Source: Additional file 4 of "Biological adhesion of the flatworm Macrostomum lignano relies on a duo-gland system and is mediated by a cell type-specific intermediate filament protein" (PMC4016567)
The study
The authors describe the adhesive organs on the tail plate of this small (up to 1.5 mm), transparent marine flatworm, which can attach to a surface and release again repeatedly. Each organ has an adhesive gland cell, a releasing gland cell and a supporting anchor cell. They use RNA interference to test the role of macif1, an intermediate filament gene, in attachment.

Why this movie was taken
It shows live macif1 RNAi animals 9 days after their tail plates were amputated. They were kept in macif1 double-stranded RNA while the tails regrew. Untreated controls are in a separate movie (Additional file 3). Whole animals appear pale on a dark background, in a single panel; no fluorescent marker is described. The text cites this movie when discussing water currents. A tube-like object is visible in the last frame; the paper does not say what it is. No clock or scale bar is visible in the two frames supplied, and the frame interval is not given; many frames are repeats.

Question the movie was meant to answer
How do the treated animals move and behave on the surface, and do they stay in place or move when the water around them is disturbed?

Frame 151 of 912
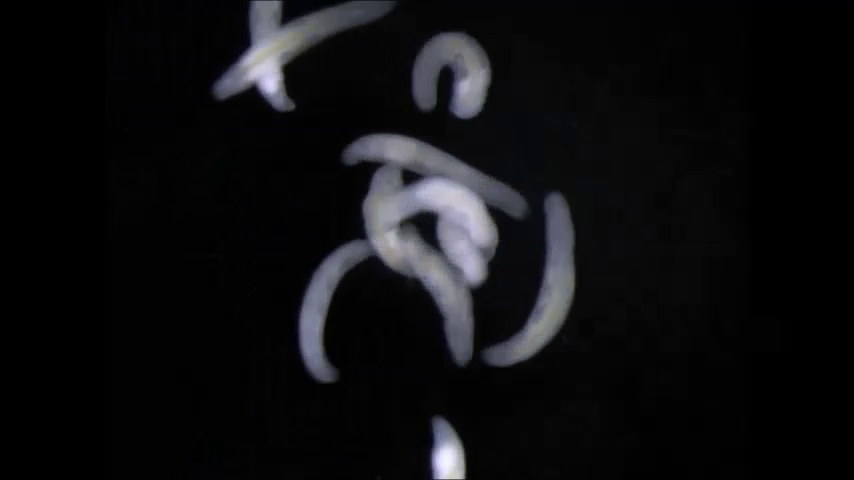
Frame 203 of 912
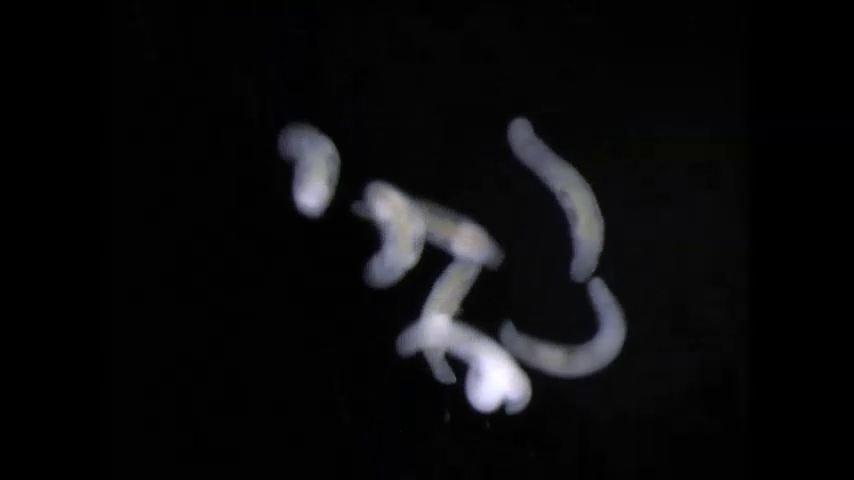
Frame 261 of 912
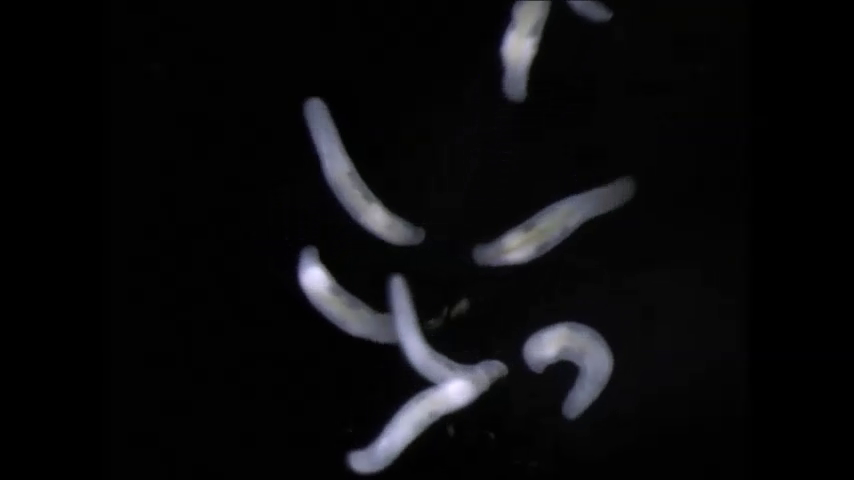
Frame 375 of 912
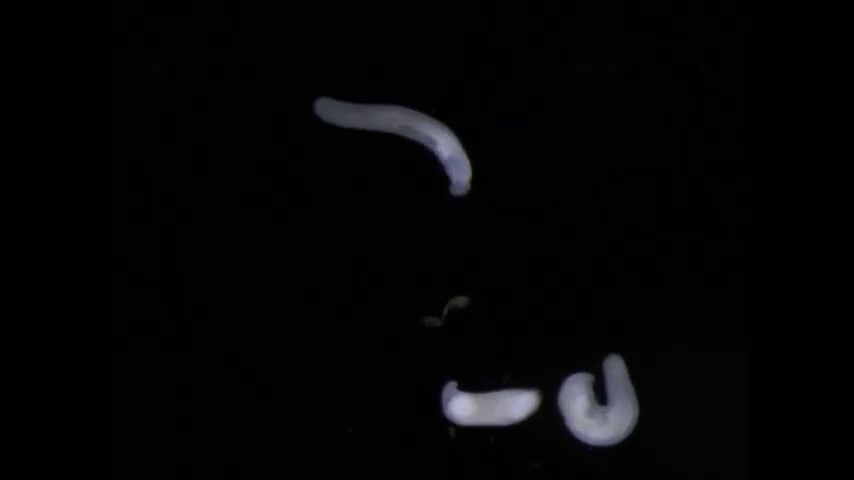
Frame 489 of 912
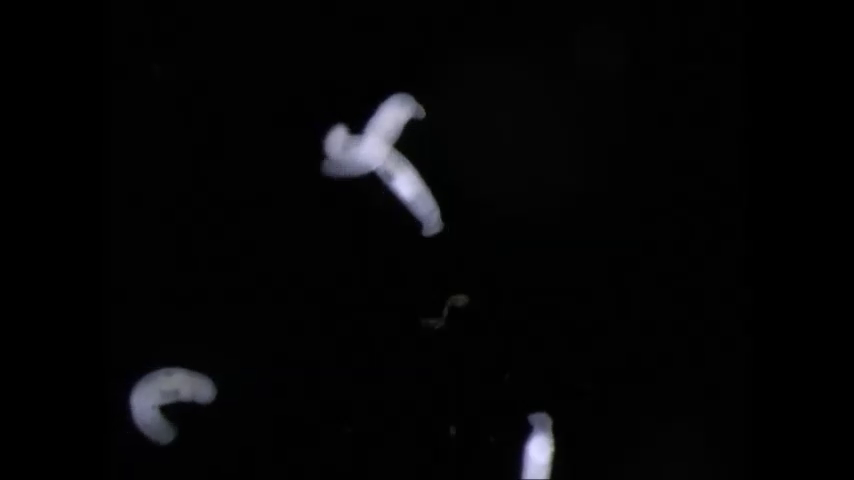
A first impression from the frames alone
A treated worm pivots and contracts around one nearly fixed tail-like end, despite macif1 RNAi. Seen: the hooked end keeps almost the same place relative to the still flake in frames 313-417, while the body swings from below and to one side round to the other, shortens and re-extends. Known: a body pulling on an unanchored end should usually drag that end toward its middle. Inference: the regrown tail may still grip against the animal's own muscle. Macif1 loss would then lower the failure force of the anchor cell and not abolish adhesion. Incomplete knockdown, or friction and mucus at a resting tail, would look the same.

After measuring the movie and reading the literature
Treated worm's tail stays put, then slips
In one flatworm treated to disable its tail-gripping cells, the tail tip stayed almost in place while the body shortened and stretched again; other treated worms' tails were dragged by varying amounts, so weak sticking, which the authors already describe, cannot be told from ordinary friction.

The question is whether a worm lacking the anchor-cell filament protein can still hold on by its tail. The tests that would settle it (tailless or glue-deficient worms, graded flow on the same worm, its knockdown level) are not available, and the one comparison that could be added weakened the claim.

In one treated worm the tail end stays nearly in place while the body shortens by about a third and lengthens again. Over frames 355-413 the tail's edge varies by 1.5 px (SD) and its tip by about 2 px, range 8 px, against a flake that stays within about 2 px. The end is the tail, since it trails when the worm glides away. The first reader's span is too long: before about frame 343 the end moves by about 20 px and other worms touch the animal. 'Pivot' overstates a modest swing.

Four shortenings in three treated worms were measured. The tail took 5-11% of the length lost in the focal worm, 18% and 31% in two shortenings of the left worm, and about 60% in the upper worm. The focal tail is therefore at one end of a graded range, not in a separate class. Small tail movement also occurs without evident grip: the left worm's tail moved about 6 px while it lengthened by 35 px, and a coiled worm's tail stayed within about 2 px. An attached control drifted by about 14 px at a larger display size. With one event, no force, no frame interval and the head sometimes out of focus or out of frame, glue cannot be separated from friction.

The source paper largely anticipates the observation. It says treated worms press the tail tip down, are minimally delayed and probably adhere very briefly, and that slight water movement prevents attachment. Gland cells remain while anchor-cell filaments are missing. Its plots show zero attachments, because this minor sticking was not scored. Knockdown of the adhesive protein Mlig-ap1 gives a similar 'minor delay', and in heparin the attachment movement persists without bonding.

Weak, transient contact of the described kind remains slightly the best reading (about 45%), with passive friction close behind (about 42%). Seen: the near-still tail in one worm. Untested: bond, force and any role of macif1. The pipette part of the film cannot help, because this worm cannot be recognised there.

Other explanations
1. Friction, mucus, ciliary contact or absence of propulsion at a resting tail, about 42%. For: graded tail shares in the other treated worms and small tail movement while the left worm lengthens; a coiled worm's tail is still within about 2 px; the focal tip moves slightly in on shortening and back on lengthening. Against: one other tail was dragged 53 px.
2. Incomplete knockdown with a near-normal attachment, about 11%. For: no knockdown level is shown for this individual; its tip is about as steady as the labelled control's. Against: zero attachments in the 15 treated animals at every scored day (Fig. 6) and none at days 6-20 in Additional file 5.
3. Drift, repeated frames or head mistaken for tail, about 2%. Against: still flake, repeats removed, the end trails in gliding.

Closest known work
Nearest: PMC4016567 (opened, source), same animal and treatment, reports minuscule, very brief adherence. Left over as new: only that one tail stayed nearly still through one contraction.
PMC6410801 (opened): Mlig-ap1 RNAi worms could not adhere securely but had a minor delay in forward movement; Mlig-ap2 RNAi was completely non-adhesive; in heparin the attachment movement persists without bonding. Same kind of residual or empty attachment behaviour, different gene or treatment.
PMC6745481 (opened): Mile-if1 RNAi in Minona ileanae strongly reduced attachment capacity; related filament gene, other species, no tail tracking.
PMC9229212 (opened): Tmed-if1 RNAi scored non-adhesive in a polyclad.
PMC8621496 (opened): reduced attachment after ap1-like and loss after ap2-like knockdown; restates that Mlig-if1 knockdown worms could not attach.
PMC4890501, PMC11075559 (opened): nothing on residual grip in the passages found.

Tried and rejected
Stage drift, repeated frames and head-for-tail confusion rejected. The claimed hold from 313 rejected: the end moves about 20 px before 343. The geodesic endpoint was not used as the focal tip (it jumps between hook and bend); left-edge and top-of-hook measures were used. Frames 341-353 were excluded from length figures because worms merge. The right neighbour was tracked but not counted: its endpoints swap while coiled and merge with the focal worm. The left worm's endpoints after about 499 were not counted because it is coiled. Control tip values before 304 and after 400 were discarded (crop box or neighbouring worm captured the maximum). The pipette part was viewed, but the focal worm cannot be identified there, so its resistance to flow is not testable.

